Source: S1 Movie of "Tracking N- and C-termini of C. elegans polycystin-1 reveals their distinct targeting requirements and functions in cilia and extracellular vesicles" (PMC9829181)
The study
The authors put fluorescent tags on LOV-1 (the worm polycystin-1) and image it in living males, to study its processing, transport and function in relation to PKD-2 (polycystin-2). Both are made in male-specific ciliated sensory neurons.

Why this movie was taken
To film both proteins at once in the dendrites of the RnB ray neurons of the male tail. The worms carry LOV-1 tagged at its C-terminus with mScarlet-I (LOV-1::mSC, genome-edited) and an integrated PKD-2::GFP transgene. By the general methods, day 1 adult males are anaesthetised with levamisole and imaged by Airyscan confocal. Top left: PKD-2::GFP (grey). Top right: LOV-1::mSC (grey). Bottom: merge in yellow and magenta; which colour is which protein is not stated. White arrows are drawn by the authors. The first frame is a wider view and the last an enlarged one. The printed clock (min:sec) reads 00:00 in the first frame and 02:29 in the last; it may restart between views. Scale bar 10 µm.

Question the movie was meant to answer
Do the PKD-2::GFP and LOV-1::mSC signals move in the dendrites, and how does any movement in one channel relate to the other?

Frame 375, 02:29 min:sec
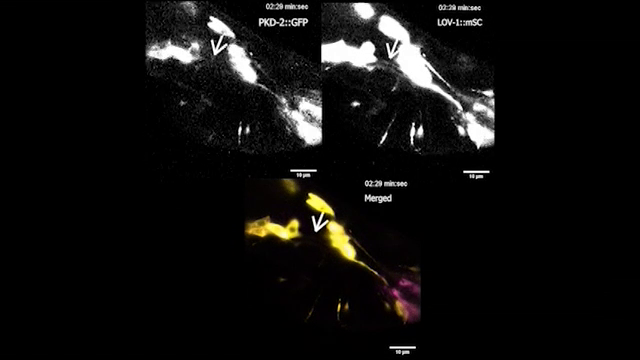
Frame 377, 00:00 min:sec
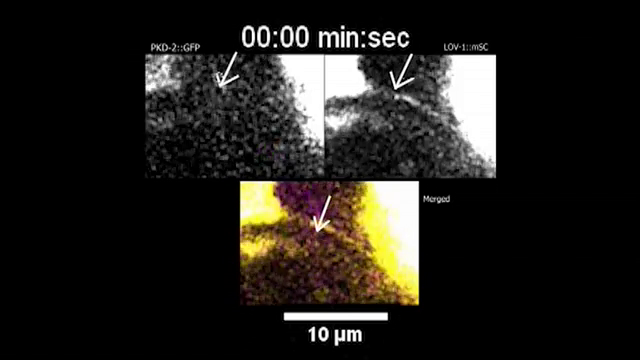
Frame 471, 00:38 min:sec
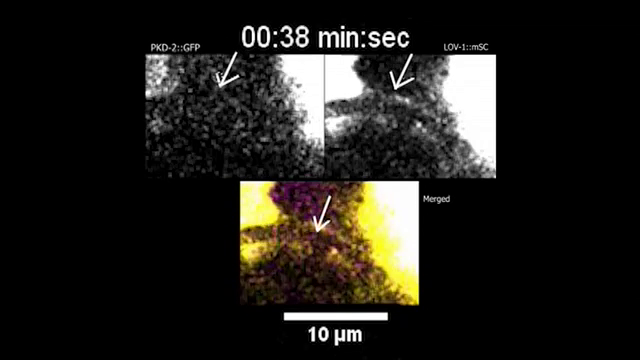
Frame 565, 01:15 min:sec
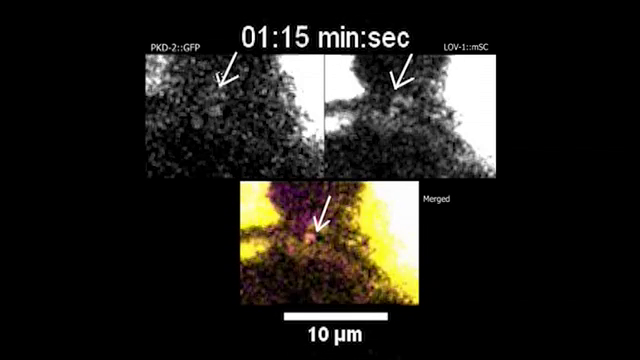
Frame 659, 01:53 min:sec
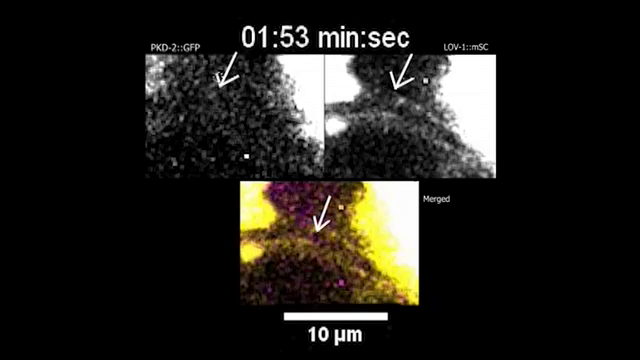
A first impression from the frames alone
LOV-1 and PKD-2 move as one unit through a run, two long pauses and two reversals. Frames: a compact spot in both channels enters near the larger cluster, runs about 4.5 µm, waits about 8 s, returns about 2.3 µm, waits again, then sets off again. The two signals stay within about 0.15 µm and turn without detectable delay. Inference: two separate vesicles would be unlikely to match both reversals, so the polycystins probably share a carrier outside the cilium. Knowledge: opposing motors on one vesicle can give such motion. Limits: this is one carrier, and both views show the same recording.

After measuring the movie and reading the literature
Two polycystins ride one carrier back and forth
In one neurite of one living worm, a single spot carrying both polycystin proteins ran, stopped, turned back, turned again and left with its two colours in step; the authors had already plotted this track.

What is missing comes first. No single-tag worm imaged in both channels, no second two-colour movie and no motor experiment is available, so the claim concerns one carrier in one worm (1 of 1), and the cause of its turns is untested.

LOV-1 and PKD-2, the worm polycystins, must reach the cilium of male ray neurons along the dendrite. The question is whether they travel together. The reader picked out one spot in S1 Movie carrying both tags.

The spot is real. A kymograph along the lower neurite shows one unbroken zig-zag in each channel, and the same track appears in both channels of the wide view of that recording. PKD-2 signal along the LOV-1 track averages 54 grey levels against 1.4 ± 3.4 for time-shifted copies, though it falls below threshold in about 15% of frames. The carrier creeps left, speeds up to about 0.6 µm/s, stops for about 9 s, goes back 2.6 µm, turns within about 5 s, returns, slows again and leaves. The reader's outline holds, but the first run is nearer 6 µm and the pause at the second turn is short. Separately fitted positions correlate at 0.996 with 0.14 µm robust scatter and no detectable lag. A few frames differ by 0.4-0.5 µm, and fits disagree more before 28 s, when the spot is dim.

Bleed-through is unlikely: LOV-1-bright neurites hardly raise GFP and GFP haze hardly raises LOV-1, whereas the spot is strong in both. One haze point near a bright cell is raised in both, and display scaling is unknown. A granule bright in both channels, or two tethered vesicles, cannot be wholly excluded.

A shared carrier is the best reading here. How common it is cannot be said. Seven other paths gave no clear PKD-2 track, and a LOV-1 band in the saturated right dendrite has no PKD-2 partner but may be an edge effect. Opposed motors suffice for such motion in vitro; that they act here is inference. S3 has one run-reversal-stop track in one colour; S2 showed none clearly.

None of this is new. Fig 2D plots this same trajectory in both channels and labels its retrograde and anterograde parts. The text and legend call it co-transport, and Fig 7C draws the pair together. S7 shows C-terminal LOV-1 moves mainly anterograde, so this mostly retrograde carrier is not typical. In kidney cells PC1 and PC2 already needed each other to reach the trans-Golgi. Only the repeated slowing at one place is undrawn, and two visits are too few.

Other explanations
1. Bleed-through, or an autofluorescent granule bright in both channels. Bleed-through is disfavoured by the static-structure test. A granule is not excluded by spectra; no single-tag or untagged two-channel movie exists in the set. About 5%.
2. Two separate or tethered vesicles. Separate ones would have to match a pause, two turns and a further slow phase; tethered ones cannot be resolved. About 3%.
3. Drift, focus or body movement. Other neurites and paths in the same recording do not show the zig-zag. Below 1%.
4. Repeated frames or merge crosstalk. No repeats; grey panels used; whole-panel fluctuations correlate at 0.05. Below 1%.

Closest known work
- PMC9829181, the source, opened: nearest. Same carrier, same kymograph, same conclusion. In the passages read it gives no lag, separation or bleed-through number.
- PMC4237283, opened: mammalian PC1 and PC2 form a complex in the ER and need each other to reach the trans-Golgi and cilium. Kidney cells and biochemistry in the passages read, no live dendrite carrier.
- PMC10662051, opened: purified dynein and kinesin-3 on vesicles give runs, pauses and reversals. Not polycystins.
- PMC5716593, PMC11081264, abstracts only: shared or mixed carriers of synaptic vesicle proteins in worm neurons.
Left as new: only the measured lag and separation and the undrawn late slow phase, for one carrier.

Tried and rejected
- The merge as an independent check: rejected, its blue channel follows both panels.
- Other two-colour carriers: 3 more paths in the enlargement and 4 in the wide view give no clear moving track in PKD-2. The raised correlation on 'upper2' (r=0.23) comes from the same carrier crossing its left end. Weak correlations elsewhere (right dendrite 0.28, lower dendrite 0.14, upper 0.08, belly 0.03) have no traceable track; shared slow brightness change is possible. Much of the LOV-1 panel is saturated, so this search cannot count single-protein carriers.
- Against full sharing: the right dendrite shows a slowly shifting LOV-1 band at about 7-9 µm with no PKD-2 match. It lies in a display-saturated dendrite, so I cannot tell a LOV-1-only object from an edge effect.
- My earlier statement that the upper neurite shows no track in either channel was too strong: faint unconfirmed streaks are present.
- A channel lead: best lag zero.

